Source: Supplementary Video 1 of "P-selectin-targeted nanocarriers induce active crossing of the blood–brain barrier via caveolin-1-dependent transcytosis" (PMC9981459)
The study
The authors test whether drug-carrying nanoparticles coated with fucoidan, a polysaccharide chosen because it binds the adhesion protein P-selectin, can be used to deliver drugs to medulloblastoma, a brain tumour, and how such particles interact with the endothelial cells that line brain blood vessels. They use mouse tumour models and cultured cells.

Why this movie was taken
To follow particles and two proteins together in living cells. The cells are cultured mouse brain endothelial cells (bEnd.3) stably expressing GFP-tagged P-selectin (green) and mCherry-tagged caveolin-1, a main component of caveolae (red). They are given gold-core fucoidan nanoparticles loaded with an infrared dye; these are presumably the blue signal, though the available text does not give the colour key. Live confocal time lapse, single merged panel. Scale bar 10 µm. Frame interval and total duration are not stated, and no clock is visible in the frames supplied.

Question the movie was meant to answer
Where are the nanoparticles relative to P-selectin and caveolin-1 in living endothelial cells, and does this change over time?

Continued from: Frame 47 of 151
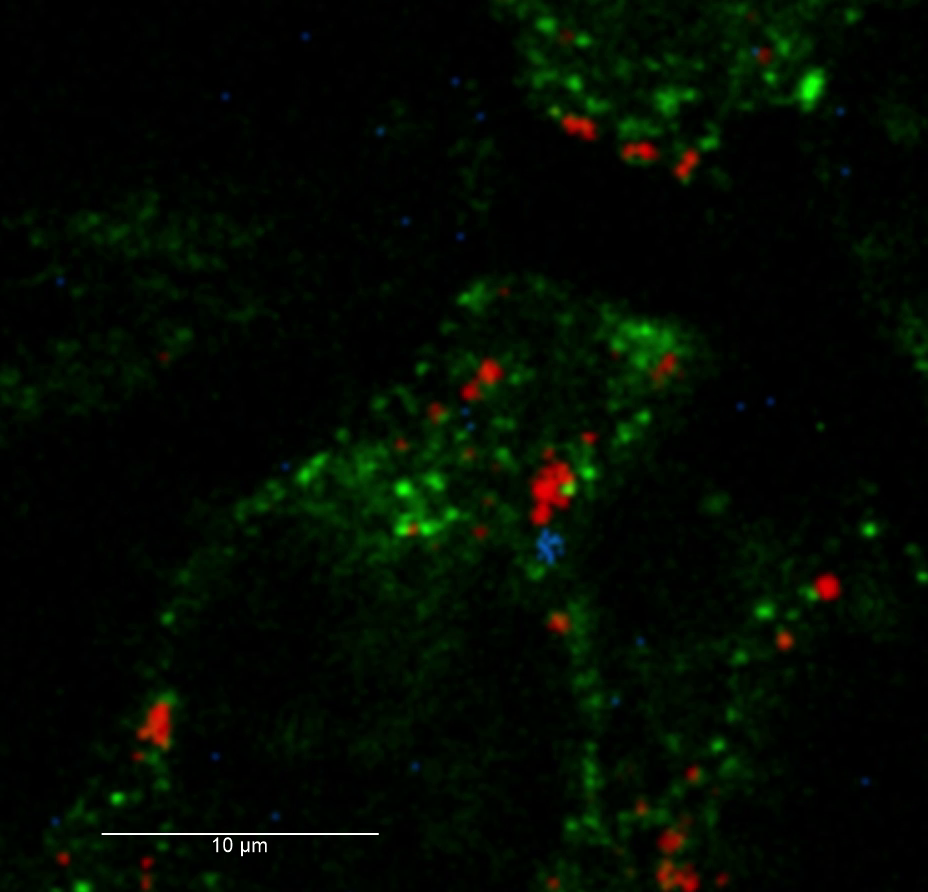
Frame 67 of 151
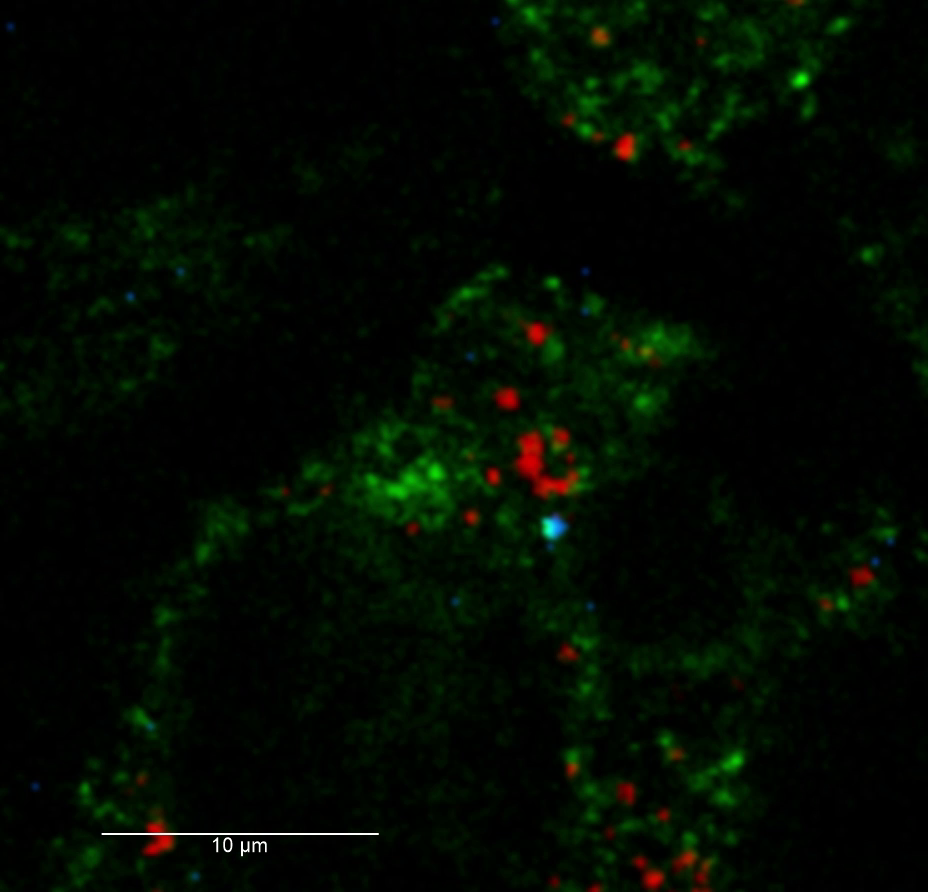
P-selectin now coincides with the main particle group, while the caveolin-1 bodies make contact and draw away. Across four new exposures, the caveolin-1 cluster first sends its leading lobe to the edge of the particles, then withdraws and regroups as a curved chain about 0.7 µm away. No obvious caveolin-1 signal stays behind, so that contact was brief.

The particles remain within about 1 µm of their previous site. P-selectin touches them in the second exposure, then covers almost half of the group in both the third and the fourth. This recurrence fits fucoidan gathering the receptor on the membrane, or a P-selectin vesicle reaching retained particles. The overlap exceeds what the dye's own display would add and what random placement in this cell usually gives. Still, two signals within the resolution limit need not be bound.

Elsewhere, caveolin-1 thins along the upper cell's edge and its large marginal cluster in the central cell breaks up, so caveolin-1 remodelling is not confined to the particle site. Local retention with P-selectin now looks likelier than caveolin-1 uptake; internalisation remains unresolved.

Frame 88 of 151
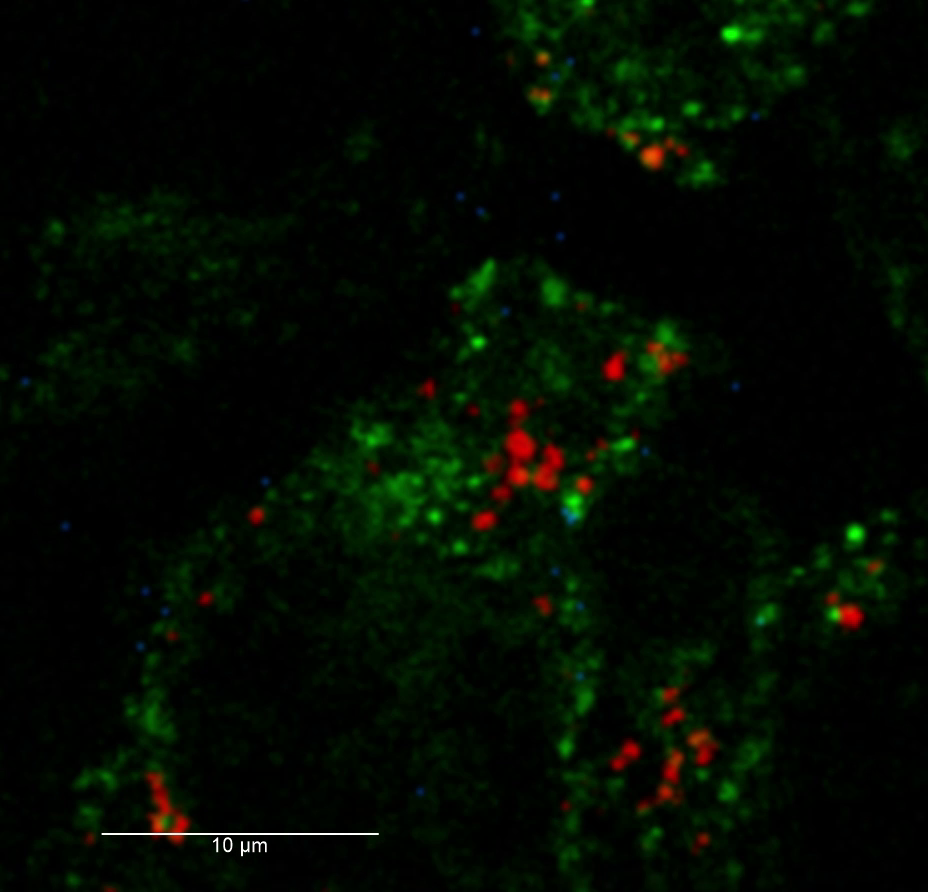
The particle group stays within about 1 µm of its site while its protein neighbours change around it over five new exposures. P-selectin still covers nearly half of it in the first two, making four exposures in a row, though in the second most of that signal belongs to a bright patch at the group's side. P-selectin then draws clear, and caveolin-1 overlaps the group in two successive exposures, slightly at first and then over more than half of it, as the chain of caveolin-1 bodies breaks up and regroups nearby. Finally P-selectin again overlaps the now dimmer group, with a caveolin-1 spot about 1 µm away.

The two overlaps alternate, and P-selectin's has lasted longer, so retention with P-selectin remains the better-supported reading, although the particles can clearly meet caveolin-1 too. Caveolin-1 bodies may dock briefly with a particle-bearing endosome or membrane patch, perhaps exchanging contents, but stacking within one optical section could look the same. The dimming may mean dispersal, loss of focus or bleaching.

In the upper cell, caveolin-1 reassembles into an edge band partly overlapping P-selectin, then breaks into spots, so its earlier thinning was reversible. The two proteins can therefore meet without detectable particles.

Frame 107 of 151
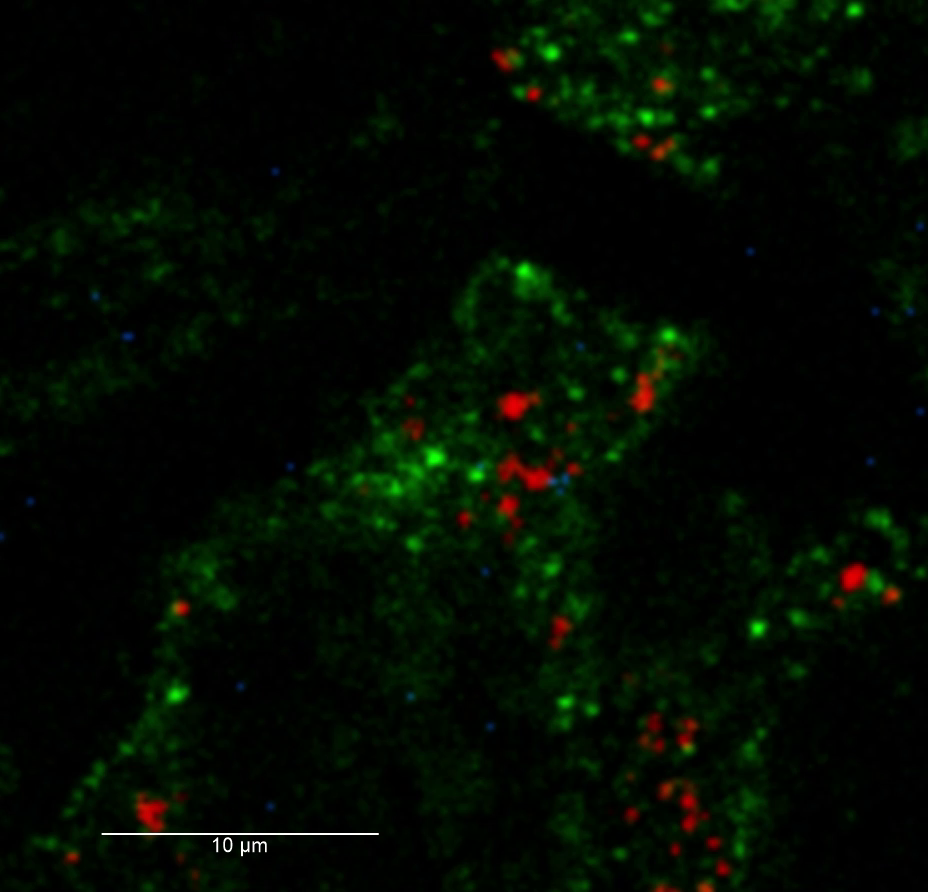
The particle group now leaves the site where it had lingered and meets the caveolin-1 bodies directly, over three new exposures. It first sits just below the tip of the caveolin-1 cluster, with the bright P-selectin patch about 1 µm away. It then appears roughly 1.6 µm farther into the cell, bright and squarely overlapping the cluster, which has itself moved little. Finally it is dimmer and split into granules at the cluster's rim.

This is the strongest particle–caveolin-1 merging so far, and the inward step makes strictly local retention less likely. A particle-bearing endosome may be moving inward and docking with caveolin-1-positive endosomes; particles sliding over the membrane above them, or different particles entering focus, could look alike. The overlap lasts one exposure, so caveolar uptake remains unproven. P-selectin need not accompany the particles throughout: no strong patch joins them at the cluster.

At the central cell's margin, caveolin-1 bodies gather, briefly overlap P-selectin, then stretch along the edge, so remodelling continues away from detectable particles.

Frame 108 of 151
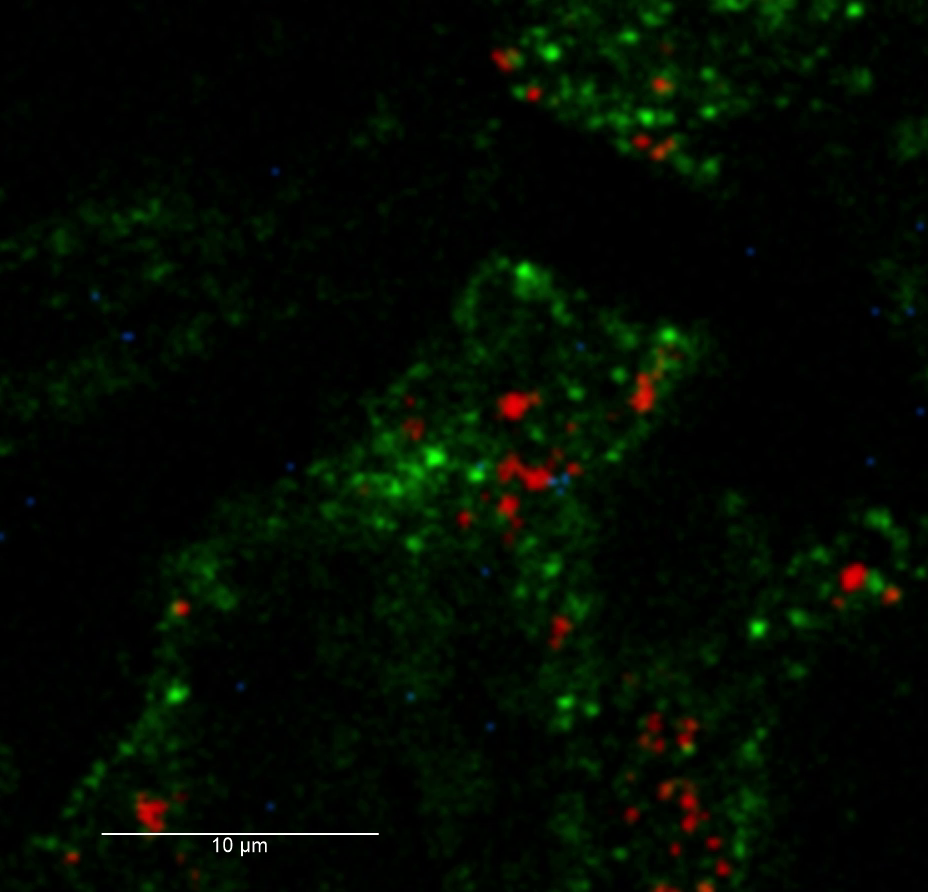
The endothelial cells show no new traffic: P-selectin grains, caveolin-1 bodies, the granular particle group and even the isolated specks outside the cells all repeat in place. The same exposure is almost certainly still being held, so the particles' position at the rim of the caveolin-1 cluster remains a single moment and says nothing about how long they stay docked there.

The held view does show three or so separate particle grains, one touching the end of the cluster and the others lying just outside it. That fits particles beside caveolin-1 membranes better than particles filling them, though it cannot tell surface from interior. On the cluster's other side, a speck-sized particle signal overlaps a bright P-selectin spot, nearly 3 µm from the main group. Particles may therefore contact the two proteins at separate places, but similar specks lie outside the cells, so this overlap could be chance.

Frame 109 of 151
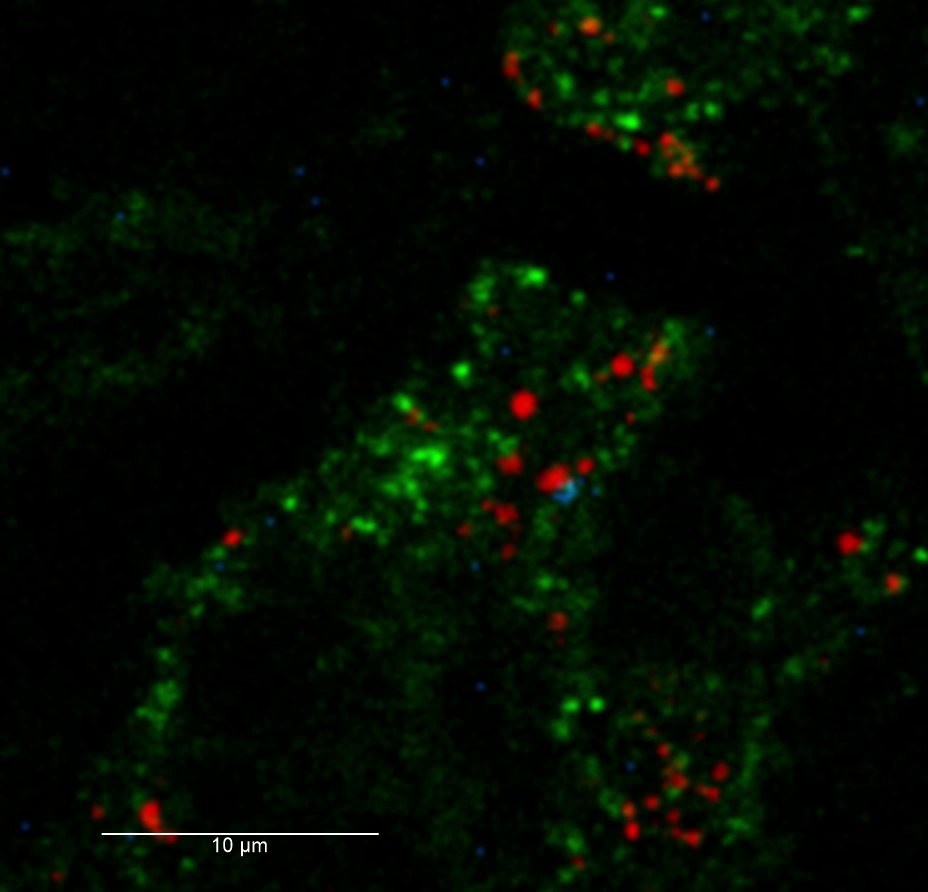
The particle group stays docked against a caveolin-1 body through a new exposure. The lobed caveolin-1 cluster splits, and its lobe nearest the particles becomes a separate oval body, apparently about 0.6 µm closer to the cell margin. The particles, which shift by about 0.5 µm in the same direction, are gathered again into a brighter patch along that body's edge. Contact has now appeared in three successive exposures, first as overlap and then at the rim, so it looks less like a chance crossing. A particle-bearing endosome tethered to a caveolin-1-positive one would fit, but so would particles on the membrane nearby.

A small part of the particle patch also seems to carry P-selectin signal, though most does not. The speck that overlapped P-selectin across the cluster has not recurred, so chance is likelier there.

Caveolin-1 also divides into separate bodies at the central cell's margin and gathers with P-selectin along the upper cell's edge, so this remodelling does not require detectable particles.

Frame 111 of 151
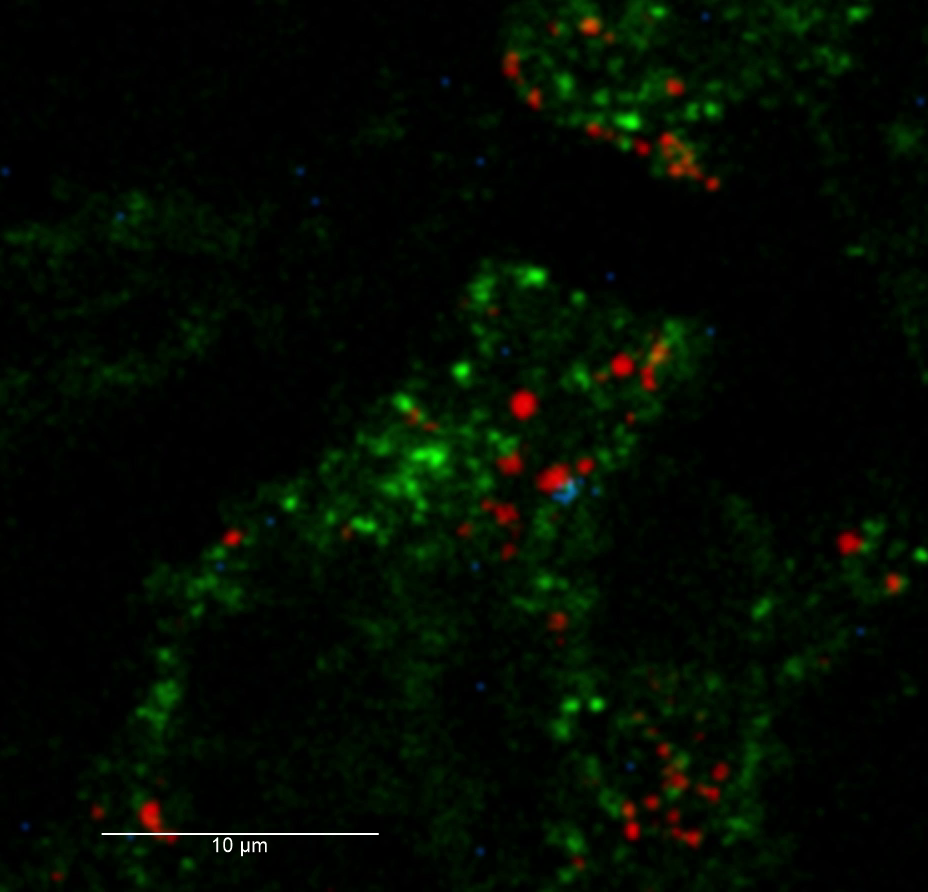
The endothelial cells show no new traffic: P-selectin grains, caveolin-1 bodies, the particle patch and even the isolated specks outside the cells all repeat in place, so the same exposure is almost certainly still being held. The particles' contact with the oval caveolin-1 body therefore still rests on three distinct exposures, and this stillness adds nothing about how long they stay docked.

The held view does show how the contact is arranged. The particles lie along one side of the caveolin-1 body, overlapping it only at the border, and the faint P-selectin signal within the patch sits near that border. Neighbouring compartments, or a particle-bearing membrane patch pressed against a caveolin-1 body, fit this better than particles filling its interior. All three signals meet within roughly the resolution limit, though, so a shared P-selectin and caveolin-1 membrane there is only a guess, and uptake remains unproven.

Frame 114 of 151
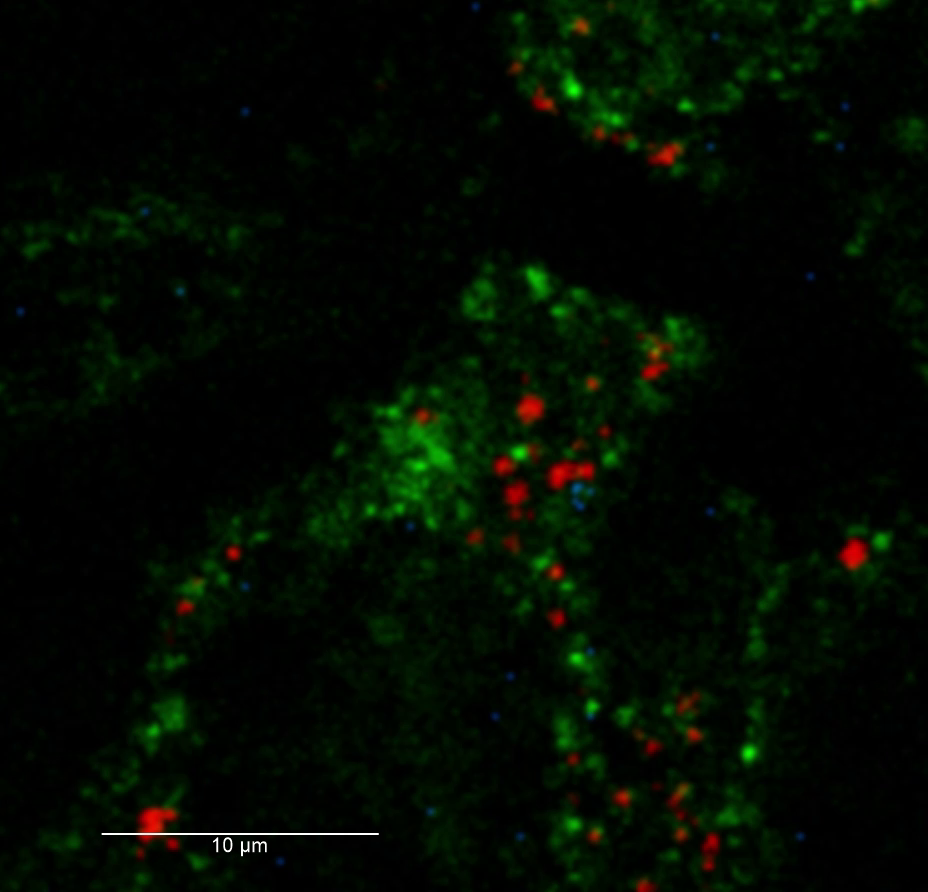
The particle group loosens into three or so grains but stays beside the same caveolin-1 bodies, so proximity outlasts overlap. In this new exposure the oval caveolin-1 body appears to have joined its smaller neighbour. The grains now lie just beyond its edge, about 0.4 µm from their last position. This fourth successive exposure with the two close together fits tethered neighbouring endosomes, or particles on membrane close by, better than particles held inside a caveolin-1 compartment. The looser grouping could be dispersal or a slight change of focus. No strong P-selectin patch accompanies the grains, so the faint signal within them earlier may not mark a lasting shared membrane.

In the central cell, P-selectin goes from scattered bright spots to a denser, more diffuse patch, perhaps vesicles gathering in a recycling area or membrane entering the optical plane. A large round caveolin-1 body nearby is gone, while another barely moves, so bodies differ in mobility or depth.

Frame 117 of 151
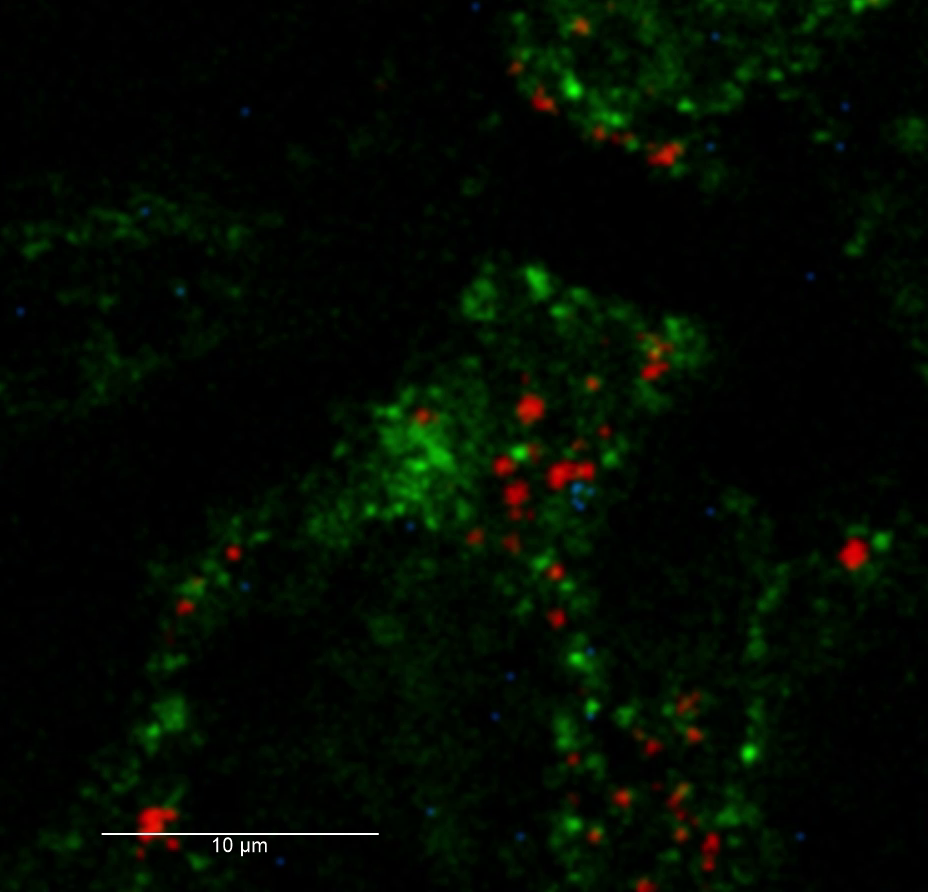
The endothelial cells show no new traffic: P-selectin grains, caveolin-1 bodies, the particle grains and even the isolated specks outside the cells repeat in place. The same exposure is almost certainly still being held, so this stillness says nothing about how long the particles stay beside caveolin-1.

The held view does refine two points. The caveolin-1 body that I said had joined its neighbour keeps a narrowed waist between two lobes, so the two may only be touching rather than fused. Along the strip of cytoplasm bordering the probable nucleus, P-selectin and caveolin-1 spots mostly alternate, with slight overlap at one, which fits largely separate vesicle populations sharing a narrow space. Two speck-sized particle signals touch P-selectin spots there. They could be single particles bound to the receptor, but similar specks lie over the probable nucleus and outside the cells, so chance overlap or noise remains possible.

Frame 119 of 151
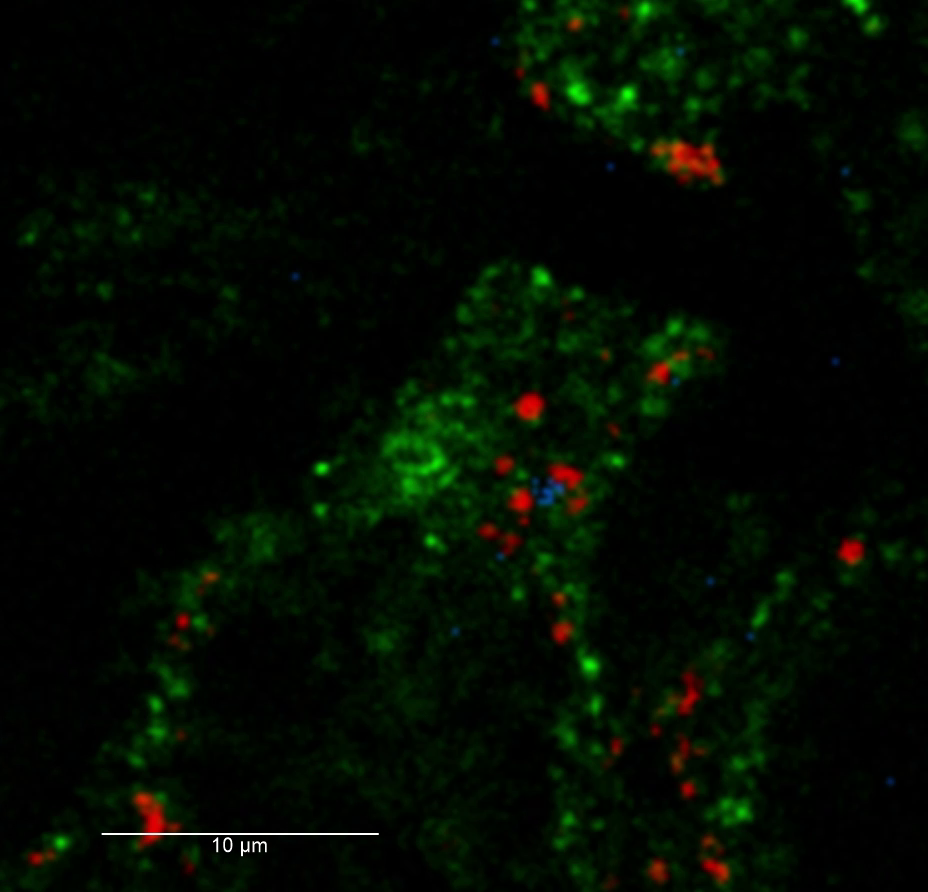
The particle group re-forms between caveolin-1 bodies, about 1.1 µm from where its loose grains lay in the last exposure. It is fuller and brighter, so its earlier loosening was probably not lasting dispersal. One side abuts a caveolin-1 body, while another body lies just across from it. Particles in a neighbouring endosome being pulled among caveolin-1 endosomes would fit, as would membrane-bound particles or others entering focus. Most particle signal still lies outside caveolin-1, and no strong P-selectin patch accompanies it.

The body beside the particles keeps an elongated outline, and a dimmer one lies about 1 µm from it, so whether the two lobes seen before have parted is unclear. The large round body hardly moves.

In the central cell, P-selectin changes from a dense patch to a ring roughly 2 µm across with a dimmer centre. This may be the membrane of a large vacuole, curved Golgi or recycling membranes, or a chance arrangement of vesicles; no particles are detectable there. At the upper cell's edge, caveolin-1 expands into a granular cluster partly overlapping P-selectin, again without detectable particles.

